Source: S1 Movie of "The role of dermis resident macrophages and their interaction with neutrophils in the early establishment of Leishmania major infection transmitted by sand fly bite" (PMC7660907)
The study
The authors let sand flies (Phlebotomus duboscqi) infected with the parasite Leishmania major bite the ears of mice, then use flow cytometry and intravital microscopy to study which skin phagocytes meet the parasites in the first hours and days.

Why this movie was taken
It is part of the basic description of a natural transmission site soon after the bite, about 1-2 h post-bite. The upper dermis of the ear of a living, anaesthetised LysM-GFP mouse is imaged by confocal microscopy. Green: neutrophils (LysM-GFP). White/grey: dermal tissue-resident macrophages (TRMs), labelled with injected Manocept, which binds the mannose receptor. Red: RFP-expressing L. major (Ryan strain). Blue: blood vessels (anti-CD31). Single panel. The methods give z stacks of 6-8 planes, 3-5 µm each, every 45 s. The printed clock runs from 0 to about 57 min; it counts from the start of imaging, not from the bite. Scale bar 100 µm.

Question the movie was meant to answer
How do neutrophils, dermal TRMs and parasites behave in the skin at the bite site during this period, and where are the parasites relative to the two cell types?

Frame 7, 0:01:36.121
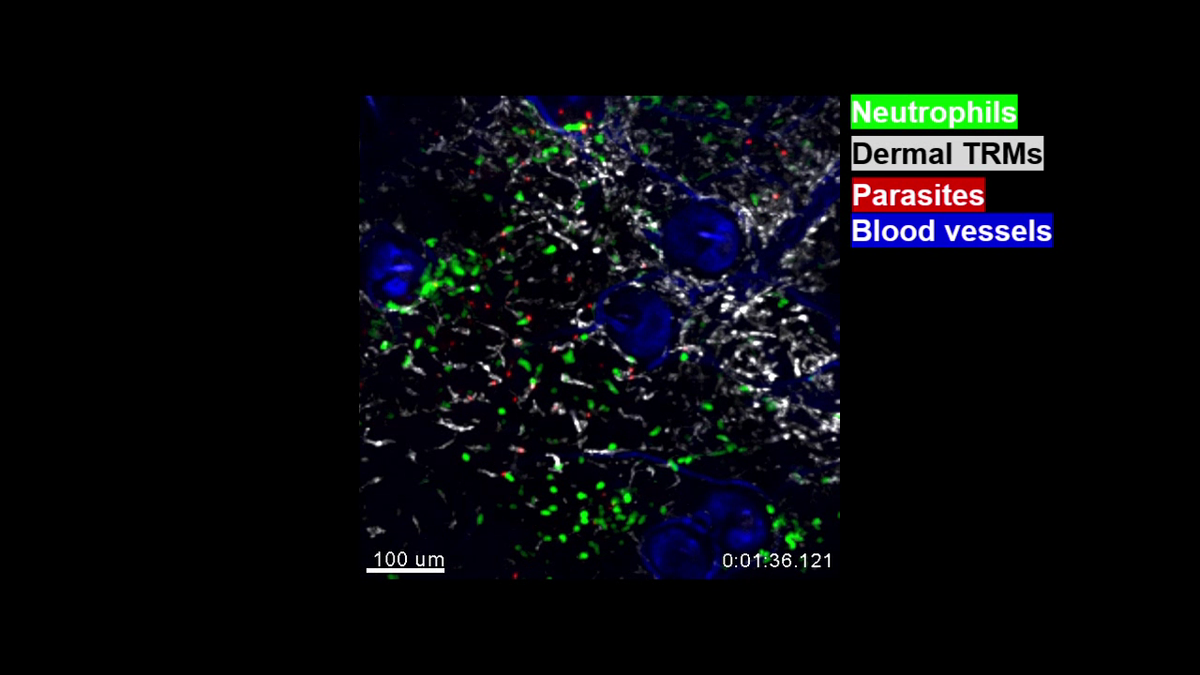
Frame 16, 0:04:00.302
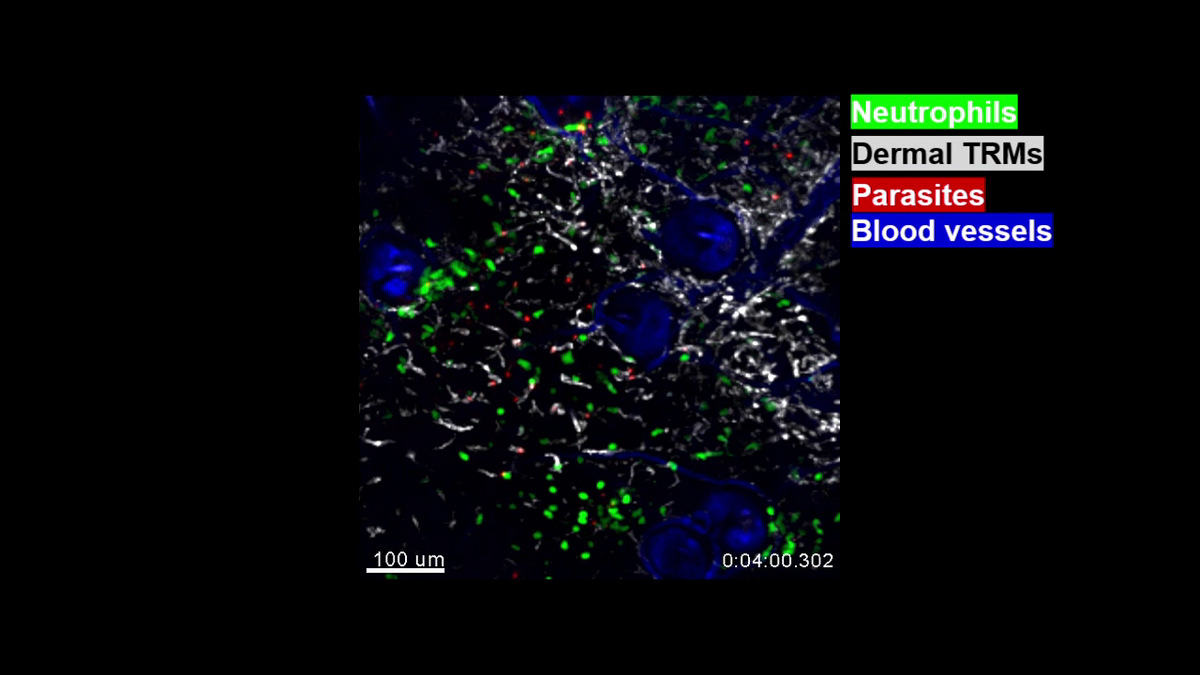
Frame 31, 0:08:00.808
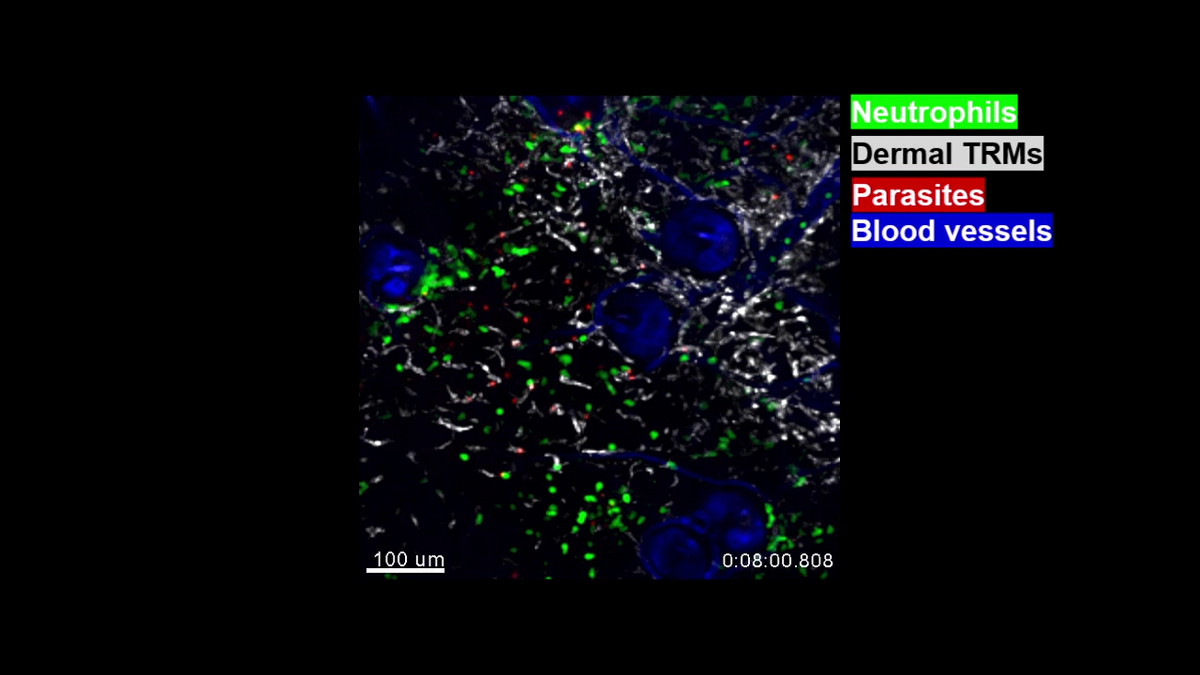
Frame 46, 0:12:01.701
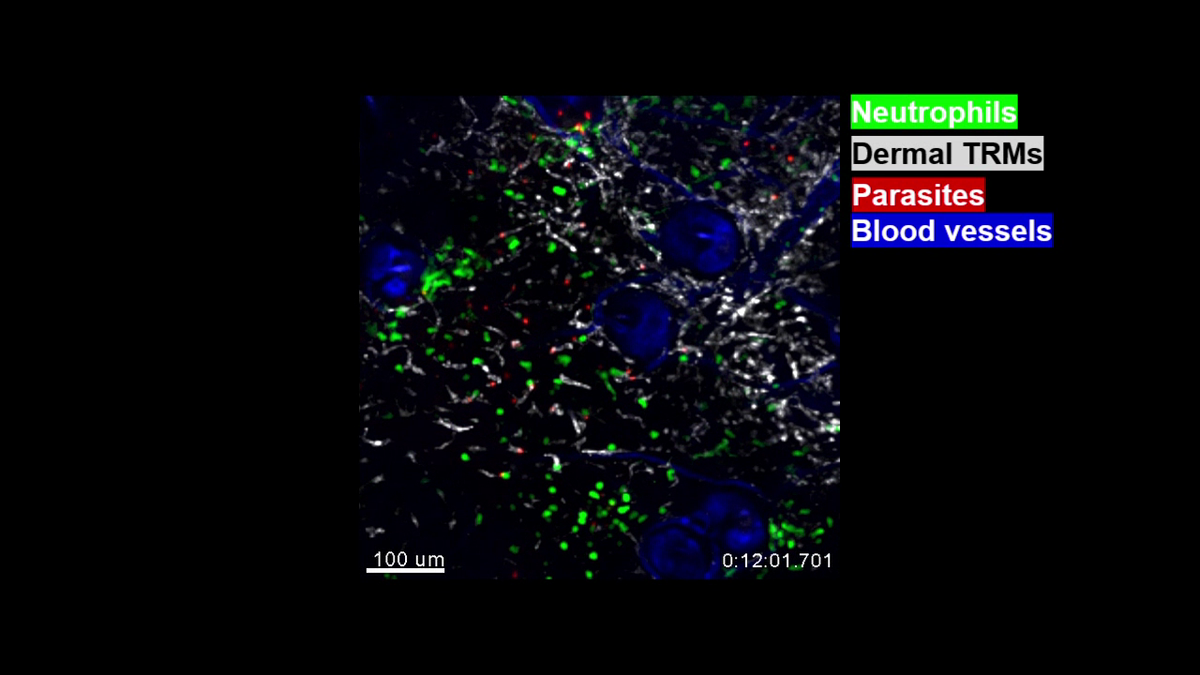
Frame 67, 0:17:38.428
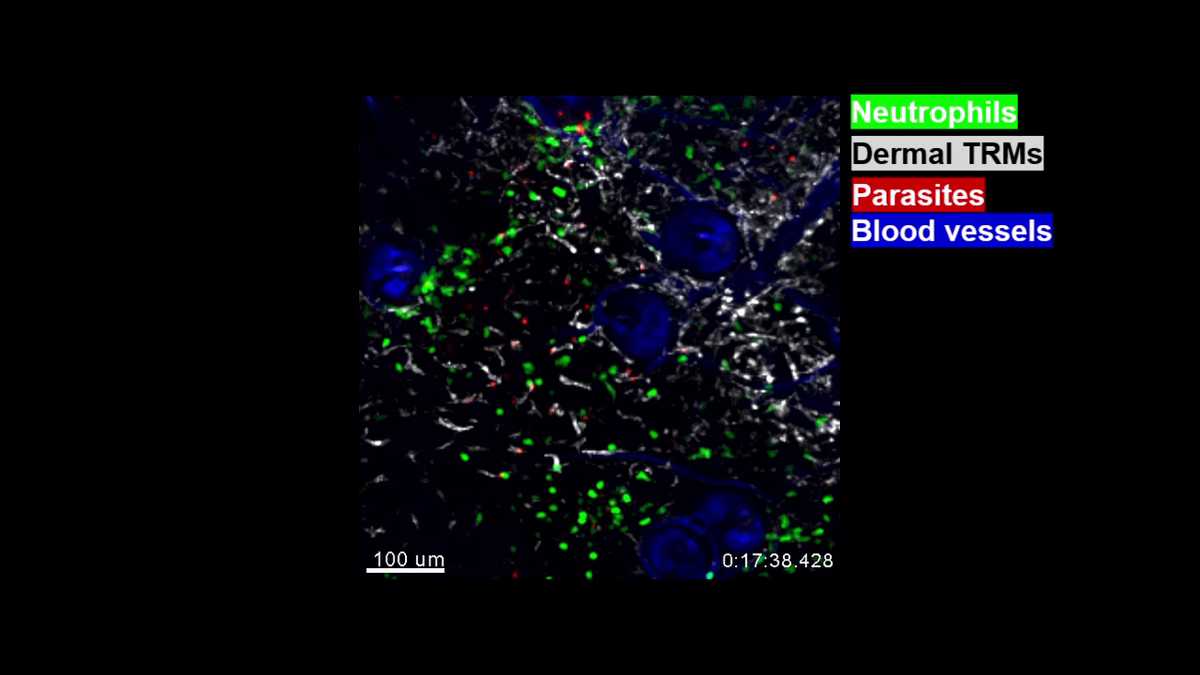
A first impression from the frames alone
One parasite draws serial neutrophil visits, then is ignored for about half an hour. Seen: one neutrophil overlaps and leaves this parasite in the first 4 minutes. Others overlap or press against it from about 13:38 to 24:03, with neighbours lining up nearby. From about 29:40 it stays exposed and unmoved, although neutrophils still crawl on or near the same TRM processes. Known: resident macrophages in other tissues can shield small lesions from neutrophils, and a neutrophil cannot take a target already enclosed by another cell. Inference: this may be a change in how detectable the parasite is, for example completion of TRM phagosome closure or loss of a local attractant, rather than chance patrol. One site, projected data.

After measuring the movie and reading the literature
Neutrophils visit one parasite, then stop coming
In skin bitten by an infected sand fly, neutrophils twice overlapped one motionless parasite on a resident macrophage in the first 24 minutes and left it in place; the mostly quiet half hour afterwards was seen at this 1 of 31 parasite spots and is best read as irregular neutrophil traffic, not proof that the parasite became hidden.

The tests that would decide the mechanism (unprojected stacks, a phagosome-closure marker, macrophage depletion) cannot be run here, and no other opened movie can replicate the pattern. What follows concerns 1 of 31 parasite spots in 1 movie.

Soon after a sand fly bite, most parasites in this field sit still while neutrophils crawl among resident macrophages. The first reader picked one parasite on a macrophage process and proposed that neutrophils visited it repeatedly, then ignored it because it had become hidden.

The visits are seen. A bright neutrophil overlaps the parasite at about 2-4 minutes and leaves. Another arrives near 13 minutes, and it and one or two companions stay until about 24 minutes. The parasite is not carried away. Bright contact occupies 15 of 36 time points in the first half and 0 of 36 in the second.

Whether it was then ignored is unsettled. Bright neutrophils within 20 micrometres fell from 26 to 2 time points, which leaves little to do the ignoring. But counting dim cells too, neighbours were present at 29 and then 14 time points, with contact at 16 and then none. That counts against my reading. Dim objects also grazed its edge late, and depth is unknown. Neutrophil cover in the wider surroundings did not fall, so a local change is possible.

The proposed cause predicts fewer contacts at macrophage-associated parasites in general. At the other 15, contact when a neutrophil was near went from 81 of 261 to 72 of 263, or from 25 of 194 to 31 of 152 for bright cells, much like the 15 free spots. Macrophage label on the target did rise, as at 2 other spots of 15, but from about 35 minutes, ten minutes after the visitors left. That order does not suit closure ending the visits.

Chance is plausible rather than proven. Shifting each spot's own record in time gives the pattern somewhere in 7-9% of runs, and random placement of two such visits gives the closing gap in 12%. The ten-minute contact itself is rare among comparable macrophage pixels and may be directed at the parasite.

The paper reports immobile parasites with mixed associations in this field, changing co-localization elsewhere and parasite transfer at 24 hours. I saw no per-parasite visit history there. Shielding by resident macrophages is known elsewhere. The most economical reading is irregular traffic at one site; a lost local signal or shielding remains untested.

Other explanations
A. TRM closure or shielding hid the parasite (first reader). About 10%. For: TRM-channel signal at the spot rose 1.28-fold between 5-12 and 49-57 min, while general TRM pixels fell from 134.6 to 122.6; only 3 of 15 measurable TRM-associated spots rose more than 1.1-fold; contact 16/29 to 0/14 near dim cells. Against: the rise starts about 35 min, some 10 min after the last bright contact; the two other risers do not show the visit pattern; no closure marker; no fall at the other 15 TRM-associated spots.
B. A brief local attractant, for example neutrophils signalling to each other, that faded. About 17%. For: two to three cells gathered at 16.8-22.5 min and only the near ring emptied. Against: one site; the near ring includes the visitors themselves, so it is not independent evidence.
C. Depth artefact: cells passed above or below without touching. About 8% for the bright contacts, since cells stayed over the spot for 10 min; untestable in projection, and plausible for the dim late cells.
D. Drift, focus or bleaching. Rejected as the main cause: small drift and persistent red and TRM signals. Field bright-green area did fall, from 0.0086 at the start and about 0.0065 mid-movie to about 0.005, too little to explain 15 to 0.

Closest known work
Nearest opened: PMC7660907 (source). Same: this field, immobile parasites, mixed association with neutrophils and TRMs, and changing neutrophil co-localization over time. Differs: it shows neutrophil-to-TRM transfer and engulfment of infected neutrophils at 24 h (Fig 4), not neutrophils leaving a TRM-associated parasite in place. Left as new: the visit history of 1 parasite.
PMC8172142 (review; passages opened): neutrophils engulf L. major after bites; cites resident macrophages shielding bacteria from neutrophils. No serial-visit decline at one parasite in those passages.
PMC6746390 (passages opened): fungal spores pass from neutrophil to macrophage in zebrafish; here the parasite already lay on the TRM process in the first frame and stayed.
PMC6474841 (cloaking) and PMC2606057 (sand fly bite imaging): tried, not readable; known here only through PMC8172142.
PMC8648768: search listing only, not opened.

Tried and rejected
A general fall in visits at TRM-associated spots: not supported. Visit onsets go 9 to 6 at the bright threshold (7 to 6 without the target) but 5 to 11 at the low one (3 to 11 without); TRM-free spots 3 to 3 and 9 to 6. Contact given proximity is stable at the other 15. Simple shortage of neutrophils in the wider area: also not supported, as the 9-40 px ring does not fall. Of density-matched TRM pixels occupied at least 20% early, 87% (n=15, bright) and 39% (n=38, low) were equally free late; in the unmatched TRM set 33% and 35%. TRM label as a closure readout: too late, no membrane marker. S2's zero contacts at 4 whole-movie spots is not evidence of absence: in a windowed test the same movie gave contacts at up to 7 of 24 spots. First script and crop failed and were redone.

